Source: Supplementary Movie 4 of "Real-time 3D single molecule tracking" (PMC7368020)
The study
The authors build a microscope (3D-SMART) that scans a focused laser over about 1 x 1 x 2 µm, estimates a fluorescent molecule's position from photon arrivals every 20 µs, and moves a piezoelectric stage to try to keep it centred. They test it on single dyes, proteins, DNA and RNA in solution.

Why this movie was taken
It is part of the tests on double-stranded DNA of different lengths. The sample is purified 1385 bp DNA with a single fluorophore at one end, in PBS without added glycerol, at room temperature; there are no cells. This is a plotted data readout, not a camera image. Top: the molecule's 3D trajectory, with X, Y, Z axes in µm; line colour appears to mark time, though no key is given. Bottom left: fluorescence intensity (kHz) against time (s), on an axis running to just over 12 s. Bottom right: photon counts at each XY laser scan position (colour scale 0 to 20).

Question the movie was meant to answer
How do the recorded position, fluorescence intensity and photon pattern of a single DNA molecule behave over time in a low-viscosity solution?

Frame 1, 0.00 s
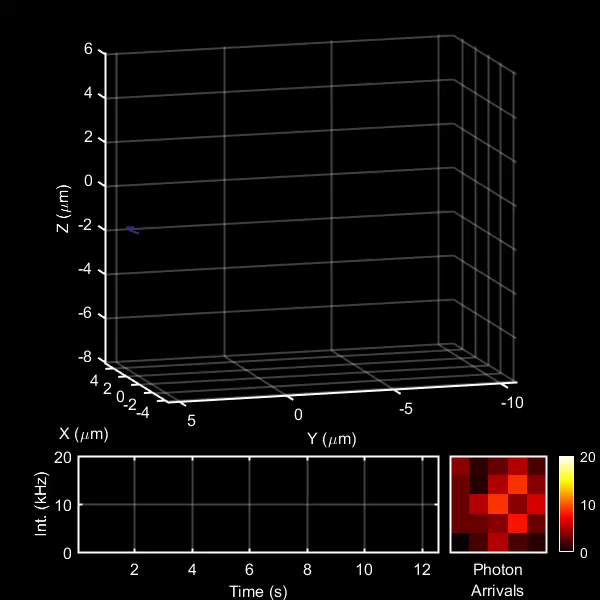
The system is one linear double-stranded DNA molecule, 1385 bp or roughly 470 nm along its contour, free in PBS. DNA stays stiff over about 50 nm, so this molecule should form a loose, constantly bending coil rather than a rod. Water collisions drive both its bending and its Brownian drift; no motor or cell structure is involved. The single dye reports one DNA end, so its motion combines travel of the whole coil with end fluctuations. From other measurements, DNA of this length in water diffuses at about 3 µm²/s, enough to wander several micrometres within seconds. Without glycerol to slow it, the experiment probes whether feedback can keep up with that motion, and for how long the lone dye keeps emitting.

At the start, the DNA has traced only a short, crooked path of well under a micrometre near Z = −2 µm, too brief to separate random diffusion from directed drift. Photons are concentrated at and just beside the scan centre, at about 10 counts in the brightest positions and few around most of the edge, which suggests the dye is emitting and held close to centre. The patchiness is expected from so few photons. No intensity trace is drawn yet, so emission stability cannot be judged.

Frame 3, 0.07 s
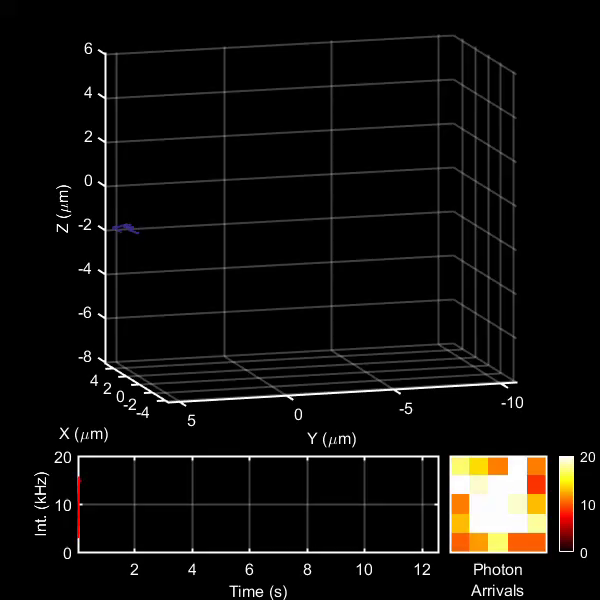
The DNA is still being jostled through the buffer, and its labelled end has moved roughly another 0.6 µm, mostly sideways toward higher Y as projected, while staying near Z = −2 µm. If playback is real time, free diffusion at about 3 µm²/s predicts a similar step along each axis, so thermal motion alone is enough, though one step cannot exclude drift.

The dye's photons first crowded toward one corner of the scan, then returned to a more central patch with a dimmer rim. The DNA end probably outran the stage briefly before feedback recentred it. That corner's count fell, so the map is refreshed rather than cumulative, and the low counts at the start may reflect a shorter collection window rather than a dimmer dye. Counts reach the top of the scale, hiding the true peak. The first intensity values, about 3–16 kHz, confirm emission but are too compressed in time to separate photon noise, off-centre excursions and blinking.

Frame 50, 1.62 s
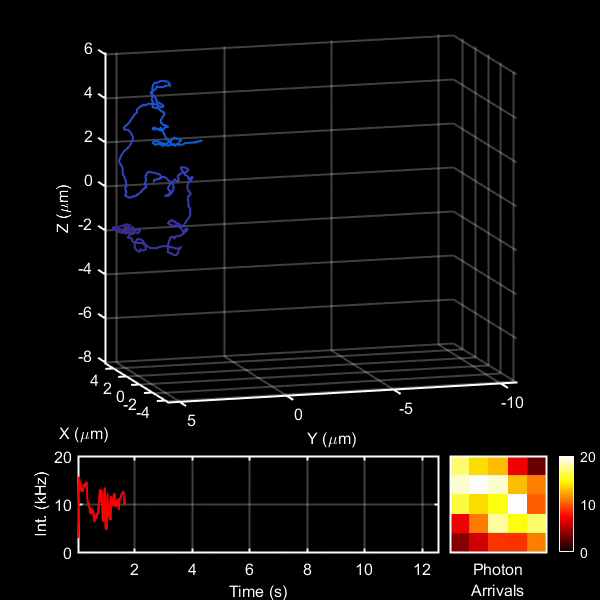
The DNA keeps wandering through the buffer, and the feedback follows without losing it. Its labelled end lingers near Z = −2 µm, dips to about −3, moves toward lower Y, then rises and doubles back. It climbs to nearly 5 µm before falling to about 2 µm. These reversals argue against steady flow and fit Brownian motion. The plotted clock shows playback is real time, so the net Z change of about 4 µm is plausible beside the roughly 3 µm rms expected from the assumed diffusion coefficient. The steepest climb, about 5 µm in a quarter second near 1 s, is unusually fast, roughly four times the 1.3 µm rms for that time. It may be a rare excursion, partly exaggerated by tracking error, because it begins while emission is only about 5 kHz.

The dye emits about 15 kHz early, falls to about 7 kHz, swings between 5 and 13, then steadies near 10–12. Recovery rules out permanent bleaching. Photons crowd one side of the scan, then the opposite side, before becoming more central, so imperfect centring probably contributes to the dips; axial error or brief blinking could too.

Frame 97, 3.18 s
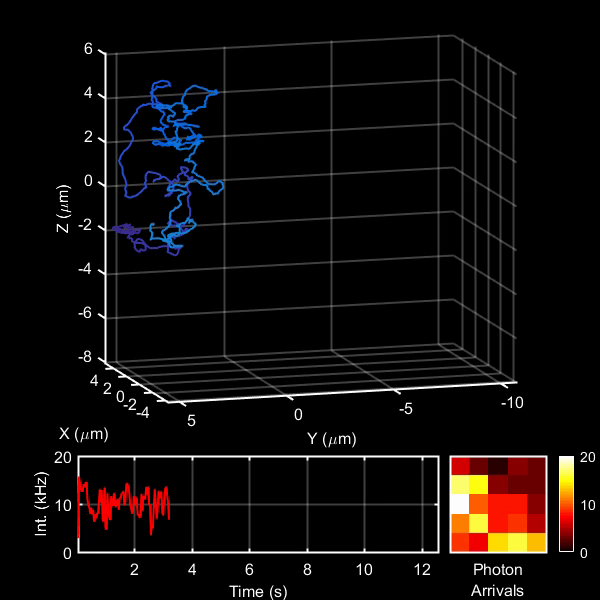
The DNA has reversed and wandered back down to near its starting depth, as expected for a coil driven by random water collisions rather than steady flow. Its labelled end lingers around Z = 2 µm, climbs again to about 4, returns to 2, then drops past a brief loop toward lower Y to about −3 before turning back up. That drop covers nearly 5 µm in about half a second, against roughly 1.8 µm rms for the assumed diffusion coefficient. Coming after the earlier fast climb, it weakens my "rare excursion" reading: the assumed coefficient may be low, or axial tracking error may stretch the Z path.

The dye mostly emits 7–14 kHz, dips to about 4 near 2.55 s, and recovers, so it remains unbleached. That fall takes only about 0.03 s and leaves photons thin across the scan with no crowded edge, so a brief dark state or axial lag fits it better than sideways lag. At the end of the interval, photons pile up on one side of the scan and stay weighted to that side as intensity falls to about 7 kHz, which fits imperfect centring.

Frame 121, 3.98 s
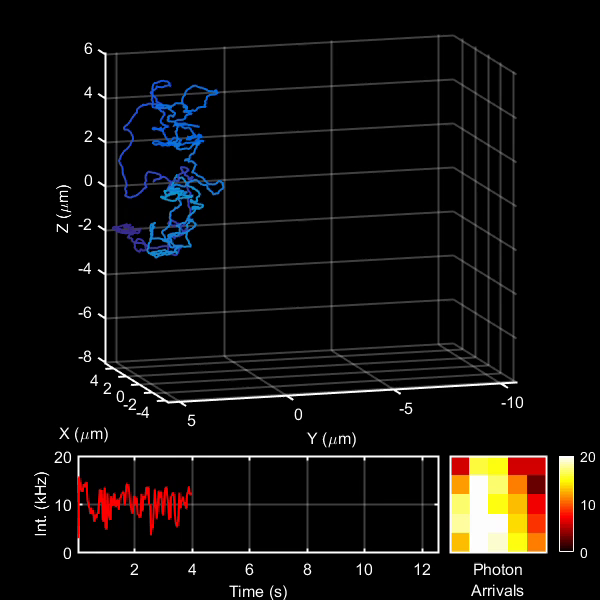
The DNA keeps diffusing with reversals: its labelled end turns back down, lingers near Z = −3 µm, then climbs to jitter just below Z = 0. The net rise of roughly 1.5 µm over 0.8 s sits within the 2.2 µm rms expected at the assumed 3 µm²/s. The climb itself, about 3 µm, takes only about 0.3 s, so my doubt about Z stretching or a low coefficient remains.

The dye dips to about 5 kHz near 3.5 s, then recovers to 12–14, so it is still unbleached. The fall begins as photons swing from one side of the scan at 3.38 s to the opposite edge at 3.42 s, so sideways lag probably starts it. At the minimum, the few photons lie back beside the scan centre, so axial lag or brief blinking may prolong it. Afterward, high-count patches shift from one side to another while emission stays strong, suggesting the DNA end repeatedly outpaces the stage slightly without leaving the scanned volume.

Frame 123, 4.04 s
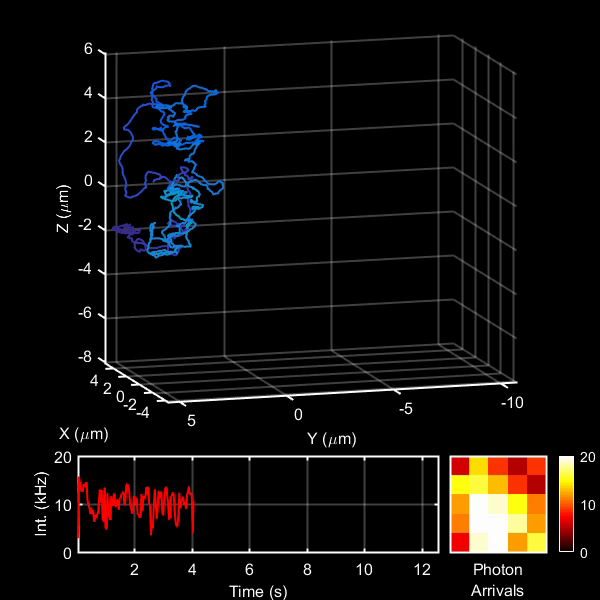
The DNA makes a quick downward excursion, and the feedback briefly loses centring and then regains it within about 0.06 s. From its jittering spot just below Z = 0, the labelled end drops roughly 1–1.5 µm, back along depths it crossed earlier. The rms step expected over this time at the assumed 3 µm²/s is about 0.6 µm, so the drop is large but possible for Brownian motion.

Midway through the drop, emission falls from about 12 to 4 kHz. The few photons crowd one side of the scan, and the opposite edge is nearly empty, so the end was probably off-centre laterally while also outrunning the axial tracking. A brief blink could have deepened the dip. One frame later, counts again saturate around and below the scan centre, toward the formerly empty edge; summed, they imply about 10 kHz or more. The dye is not bleached, and the dip was a transient lag, blink or both. The 3.5 s dip also began with photons crowding an edge, so lag is a plausible shared cause.

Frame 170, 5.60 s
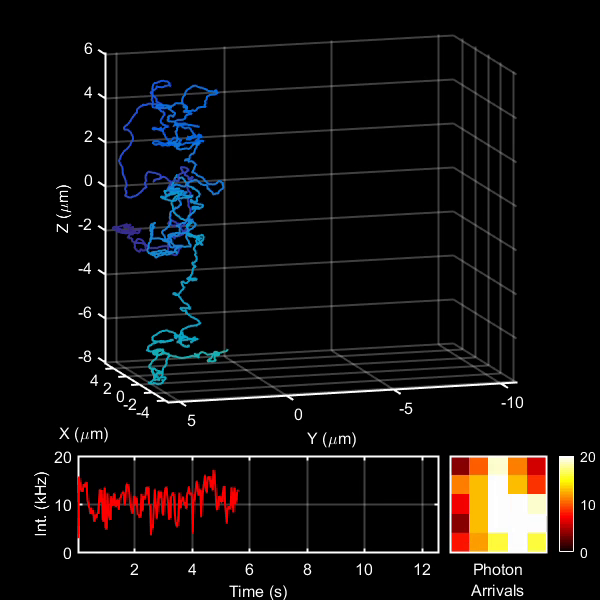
The DNA end wanders deep into the buffer, and the feedback holds it through one of its longest runs. It sinks from roughly Z = −2 to nearly −7 µm within about half a second, then loops and jitters near −7 to −8. Gravity cannot explain this, since sedimentation of such a small molecule is negligible. Chance diffusion or solution flow remains possible. The labelled end then sweeps about 3 µm toward lower Y in roughly a quarter second, against 1.2 µm rms expected at 3 µm²/s. Because this fast stretch is sideways, axial stretching alone no longer accounts for the large steps; the assumed coefficient may be too low, or tracking noise may add to both directions.

The dye climbs to about 17 kHz near 4.8 s, its highest yet, probably through better centring, so rapid motion need not dim it. It dips to about 6 kHz near 5.2 s, then recovers to 13, still unbleached. Photons now crowd beside the centre, suggesting slight miscentring.

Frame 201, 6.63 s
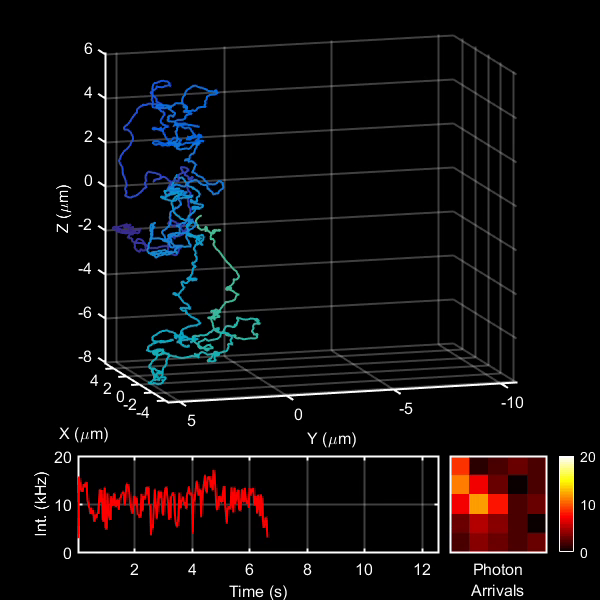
The DNA wanders at depth, then climbs steeply, and the feedback's hold weakens as it goes. Its labelled end loops toward lower Y near Z = −7 µm, turns back, and rises from about −6 to near −2 µm, approximate depths in this oblique view. This return weakens steady flow as the cause of the earlier descent. Roughly 3 µm of the rise takes only about 0.16 s, against 1 µm rms expected at 3 µm²/s, so the axial discrepancy persists.

The dye holds near 10–13 kHz through the loop, dips to about 5 during the climb, partly recovers to about 7, then falls to about 3 kHz, among its lowest readings. Photons favour one side of the scan as emission drops, then form a sparse cluster on the opposite side. The DNA end is probably outrunning the feedback, whose position estimates get noisier with fewer photons, perhaps inflating the apparent climb. Blinking could contribute. The remaining cluster suggests the dye still emits, but whether this is another transient lag or the start of losing the molecule is undecided.

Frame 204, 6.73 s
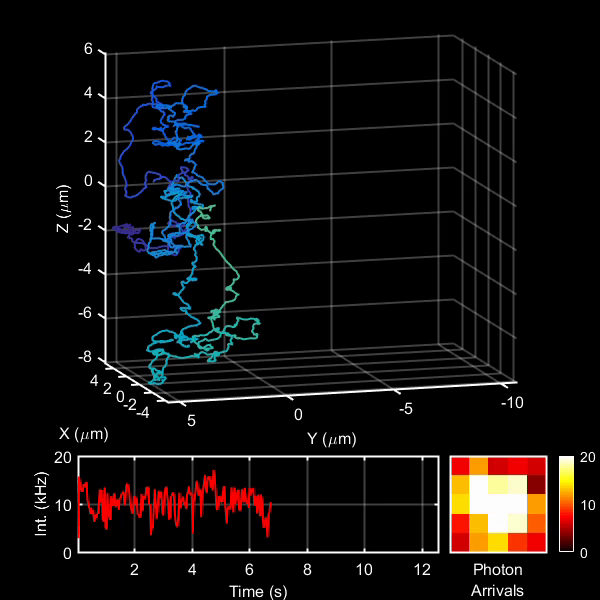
The DNA was not lost: its labelled end returns to strong emission while the feedback still holds it, so the fall at 6.63 s was another transient dip rather than bleaching or escape. The dye recovers from about 3 to 10 kHz. Most of that happens within about 0.03 s, when counts rise across nearly the whole scan and peak at its centre. The brightest photons then spread toward one edge and finally saturate in a broad central patch, so the end probably slipped slightly aside before being recentred. So fast a rebound fits either the stage catching up or the dye leaving a brief dark state.

The labelled end's motion is now modest. It rises roughly 0.4 µm, to about Z = −1 as projected, and shifts about 0.7 µm sideways toward lower Y, close to the 0.8 µm rms per axis expected at 3 µm²/s. Ordinary Brownian motion suffices here. Calmer motion accompanying better signal fits my guess that poor tracking inflated the preceding climb, but does not prove it.

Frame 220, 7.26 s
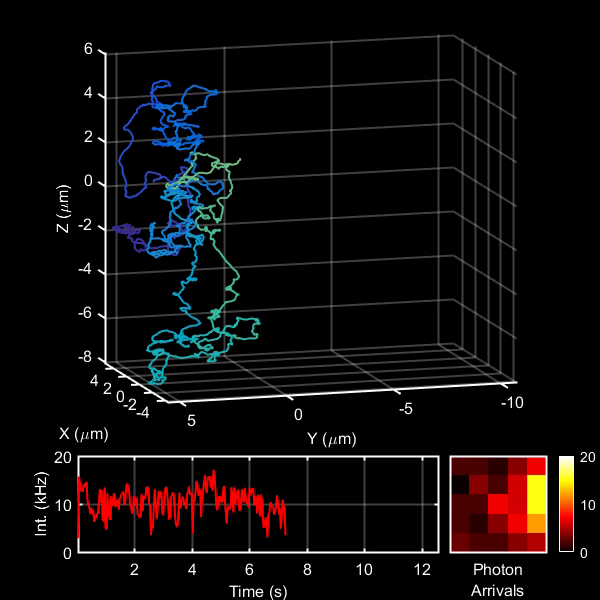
The DNA keeps reversing in the buffer, and its labelled end twice seems to outrun the feedback, in opposite directions. The end climbs from about Z = −1 to just above 1 µm, doubles back toward higher Y and down to near 0, then sweeps about 3 µm toward lower Y in roughly 0.1-0.2 s. The assumed 3 µm²/s predicts only about 1 µm rms.

Dye emission dips to about 5 kHz with photons weighted to one side of the scan, recovers to about 11 with saturated counts near the centre, then falls to about 4 with photons crowding the opposite edge. A blink alone would dim the map without moving it, so lag behind a reversing molecule fits better. Over the record so far, sideways photon offsets follow the recorded Y steps closely (correlation about 0.8), so each crowded edge probably marks the side toward which the end was heading. Part of the climb, about 1.5 µm in 0.07 s, happened while photons were plentiful, which weakens my guess that poor tracking explains fast climbs. The dye is still emitting, but the end now sits at the scan's edge, and recapture is not yet shown.

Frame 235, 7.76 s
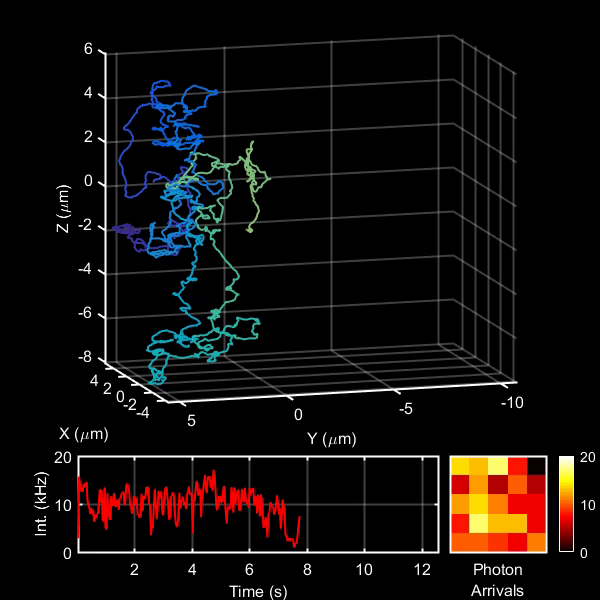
The feedback probably lost the DNA for about a third of a second, then found an emitting molecule again, perhaps the same one. Just after the photons crowded the scan's edge, emission fell to about 2–3 kHz for roughly 0.2 s and then to near 1, with sparse counts scattered across the scan and no consistent peak. The first level is about twice the later one, so an out-of-focus or nearby emitter may have contributed before leaving. The earlier dips rebounded much faster, and the edge crowding beforehand favours escape over a blink, though a dark state or bleaching could look the same.

With so little signal, the stage was probably responding largely to background: its sideways steps still follow the chance imbalance of the few photons. The jitter between about Z = 0 and 2 µm, and most of the following drop of nearly 4 µm to about −2, came while emission was below 4 kHz, so neither need be DNA motion. Emission then recovers to about 7–8 kHz, with photons spread broadly rather than centred. At the assumed 3 µm²/s, a free molecule would wander about 1.4 µm rms per axis in that gap, beyond the lateral scan. Recapture is possible, but so is a different labelled DNA drifting in, so the track's identity is no longer secure.

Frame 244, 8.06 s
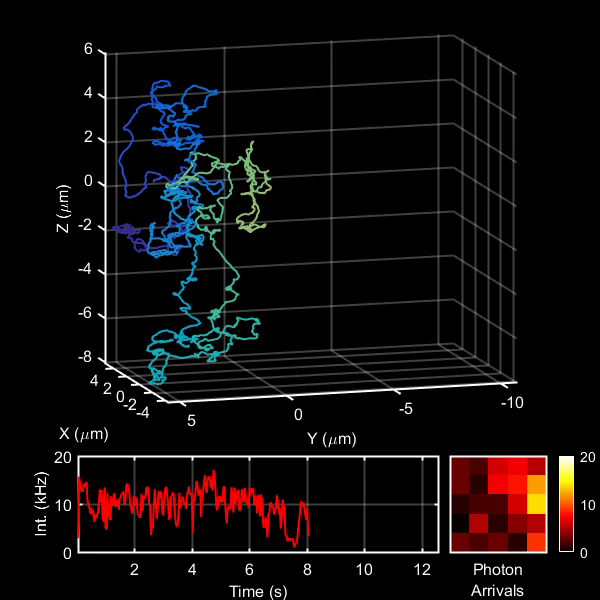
The feedback holds an emitting DNA end again for about a quarter of a second, then nearly loses it. Emission reaches about 10–11 kHz, matching the earlier single-dye level, so one dye is the simplest reading. That brightness cannot tell the original molecule from another singly labelled DNA, but if it is the original, the gap was not bleaching.

Photons first saturate near one edge, shift across the scan, gather near the centre at 7.96 s, then slip toward a corner at 7.99 s as emission eases to about 7 kHz, as expected when the stage is chasing a moving end. Meanwhile the track lingers around Z = −2 µm, then climbs about 2 µm and turns toward lower Y, mostly within the last 0.1 s. The assumed 3 µm²/s predicts roughly 0.8 µm rms per axis.

As it climbs, emission falls to about 3–4 kHz and the remaining photons crowd one edge. This repeats the pattern before the 7.3 s loss, so the end is probably escaping sideways, although blinking may contribute. The newest track positions are therefore less trustworthy.

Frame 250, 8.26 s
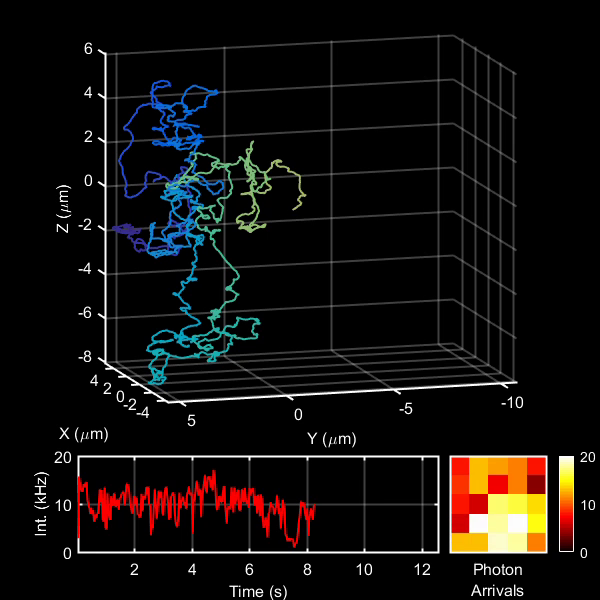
The feedback recaptured the emitting DNA end within about 0.03-0.06 s and held it for the rest of this interval, so my 8.06 s reading of a probable escape was too pessimistic. The dye recovers from about 3-4 kHz to roughly 9-10, dips slightly to about 7, then recovers, which again excludes bleaching. Counts spread across the scan and then saturate near its centre as the stage catches up.

The labelled end rises slightly to about Z = 1 µm, arcs roughly 1.5 µm toward lower Y, then drops about 2 µm. Most of that drop takes about 0.1 s, against 0.8 µm rms at the assumed 3 µm²/s, and happens with plentiful photons, so starved tracking cannot explain it.

Midway through the drop, photons saturate one corner, shift to the opposite side, then spread back, probably as the stage lags and overcorrects. Edge crowding with strong emission is evidently recoverable. Whether this is the original DNA remains unknown.

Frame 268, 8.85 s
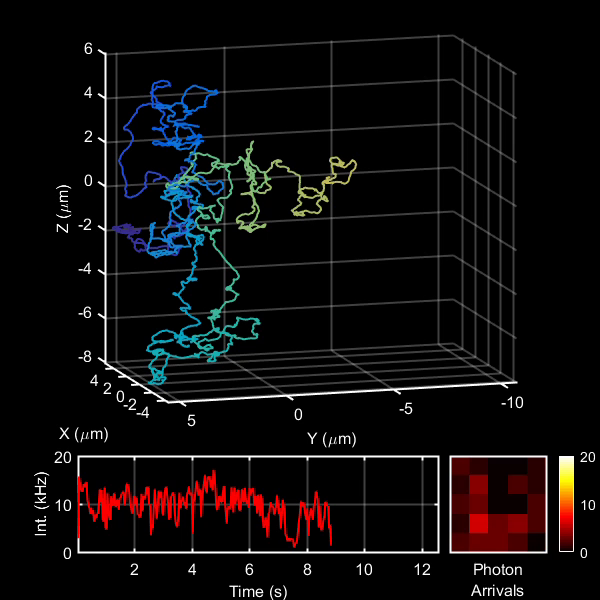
The feedback follows the labelled DNA end through another wandering stretch with repeated brief lapses, then nearly all its signal vanishes, so by the end of the interval the molecule may be lost or its dye dark. Emission first rises to about 12-13 kHz, with counts saturated slightly off centre, then falls twice to about 5 kHz, at 8.42 and 8.52 s, with photons weighted to one side and then the other. It rebounds to about 10 kHz, with counts again saturated near centre. That swapping of sides fits a stage that lags and overcorrects, though blinking may contribute. Meanwhile the end loops near Z = −1 µm, climbs 1-2 µm, and drifts about 2 µm toward lower Y overall, as diffusion with reversals would produce.

In roughly the last 0.1 s, emission first halves to about 5 kHz with photons weighted toward one edge, holds there briefly with a more central pattern, then collapses to about 1.5 kHz, near the floor reached around 7.5 s, and the scan centre is almost empty. The early edge weighting makes escape plausible, as before the 7.3 s loss; the more central pattern just before the collapse keeps a dark state or bleaching possible. The latest looping positions may therefore no longer report DNA.

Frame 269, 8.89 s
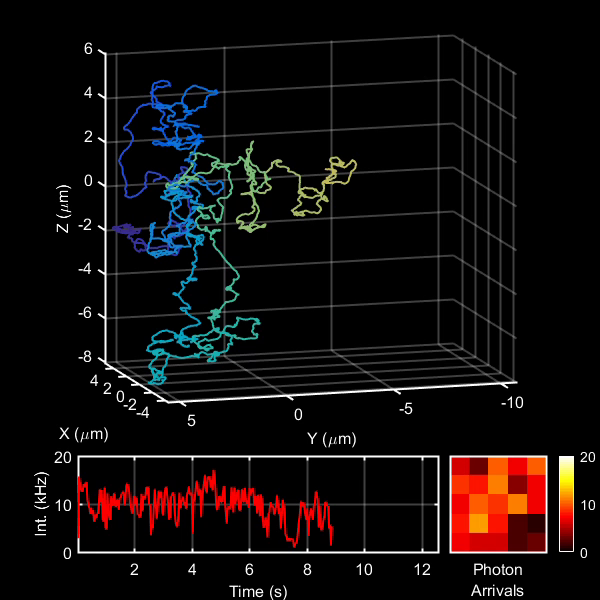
An emitting DNA end is back within the scan after the near-blackout, though it is not yet firmly held. Emission rises from about 1-2 to roughly 5 kHz within 0.04 s, half its usual level, so if this is the same molecule its dye had not bleached, and my 8.85 s suggestion of bleaching loses ground. Over so short a gap, the assumed 3 µm²/s predicts only about 0.5 µm rms per axis, so the original end could have stayed within reach. A new molecule is less likely here than after the longer 7.3-7.7 s gap.

Photons now arrive across most of the scan with no sharp peak, leaving one corner nearly empty. That spread probably reflects an end that is axially off-focus or moving relative to the stage while being recaptured. A dye leaving a dark state partway through the window could also lower the count. The track barely advances, so this recovery reveals little new DNA motion.

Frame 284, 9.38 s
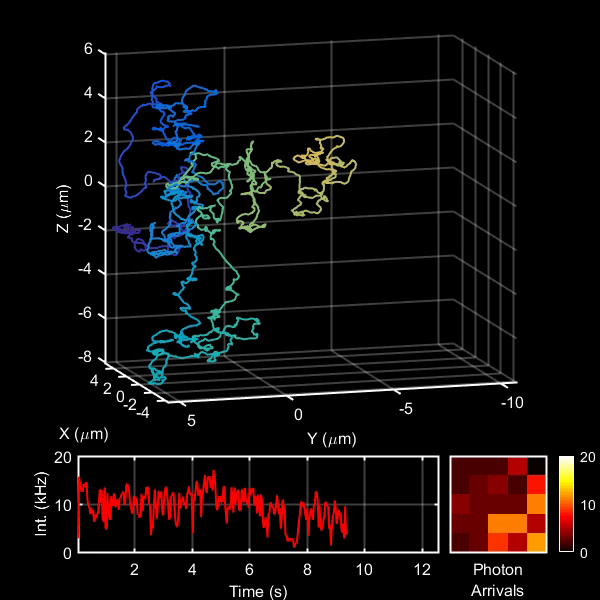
The feedback fully recaptured an emitting DNA end after the near-blackout, but its hold becomes unsteady again by the end of the interval. Emission climbs to about 10 kHz by 9.0 s, the usual single-dye level. If this is the same molecule, the 8.85 s collapse was a dark state or brief escape rather than bleaching, as I suspected at 8.89 s.

Photons crowd one side of the scan, then the opposite side, then saturate near the centre by 9.15 s, as expected of a stage catching and correcting for a moving end. The end arcs up to roughly Z = 2 µm, then turns back about 1.5 µm toward higher Y, countering the recent drift toward lower Y. This fits the 1.7 µm rms per axis expected over 0.49 s at 3 µm²/s.

From 9.22 s the track knots near Z = 1 µm while emission sinks to about 4–6 kHz with diffuse photons and to about 3 at 9.32 s, spikes to about 9, then falls again to about 3–4. At the two low points the remaining photons favour one side and then the other, suggesting the end swings past a lagging stage, so that knot may partly reflect weak tracking rather than slower DNA.

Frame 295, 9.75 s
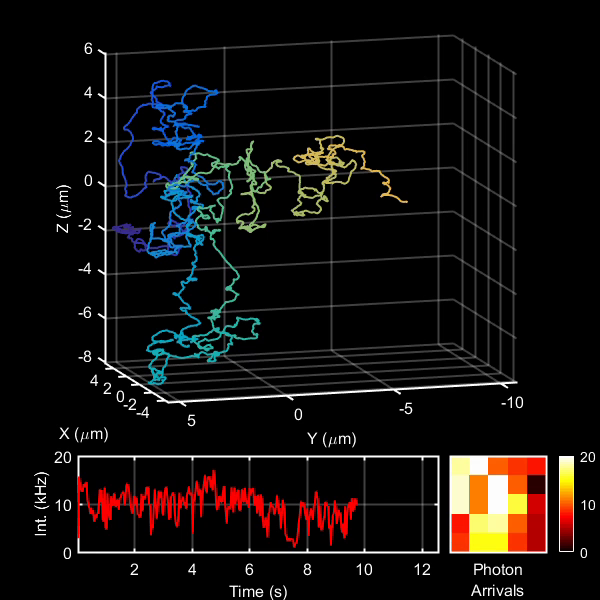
The feedback regains the labelled DNA end within about 0.07 s and follows it through a fast run, so the weak signal at 9.38 s was neither bleaching nor final escape. Dye emission rises from about 3–5 kHz to 10, with photons saturating first one edge and then the centre by 9.52 s, probably as the stage catches up. The end stays near the earlier knot, around Z = 1–2 µm, while signal returns, so that slower stretch was not just weak tracking.

From about 9.55 s, the end moves roughly 2 µm toward lower Y and falls about 2 µm, to near Z = −1 as projected, against 1.1 µm rms per axis at the assumed 3 µm²/s. Emission stays mostly near 9–11 kHz after a brief dip, while photon patches shift around the centre, as expected if the stage is chasing a moving end. The renewed progress toward lower Y makes slow solution flow worth reconsidering, though chance or a higher diffusion coefficient could suffice.

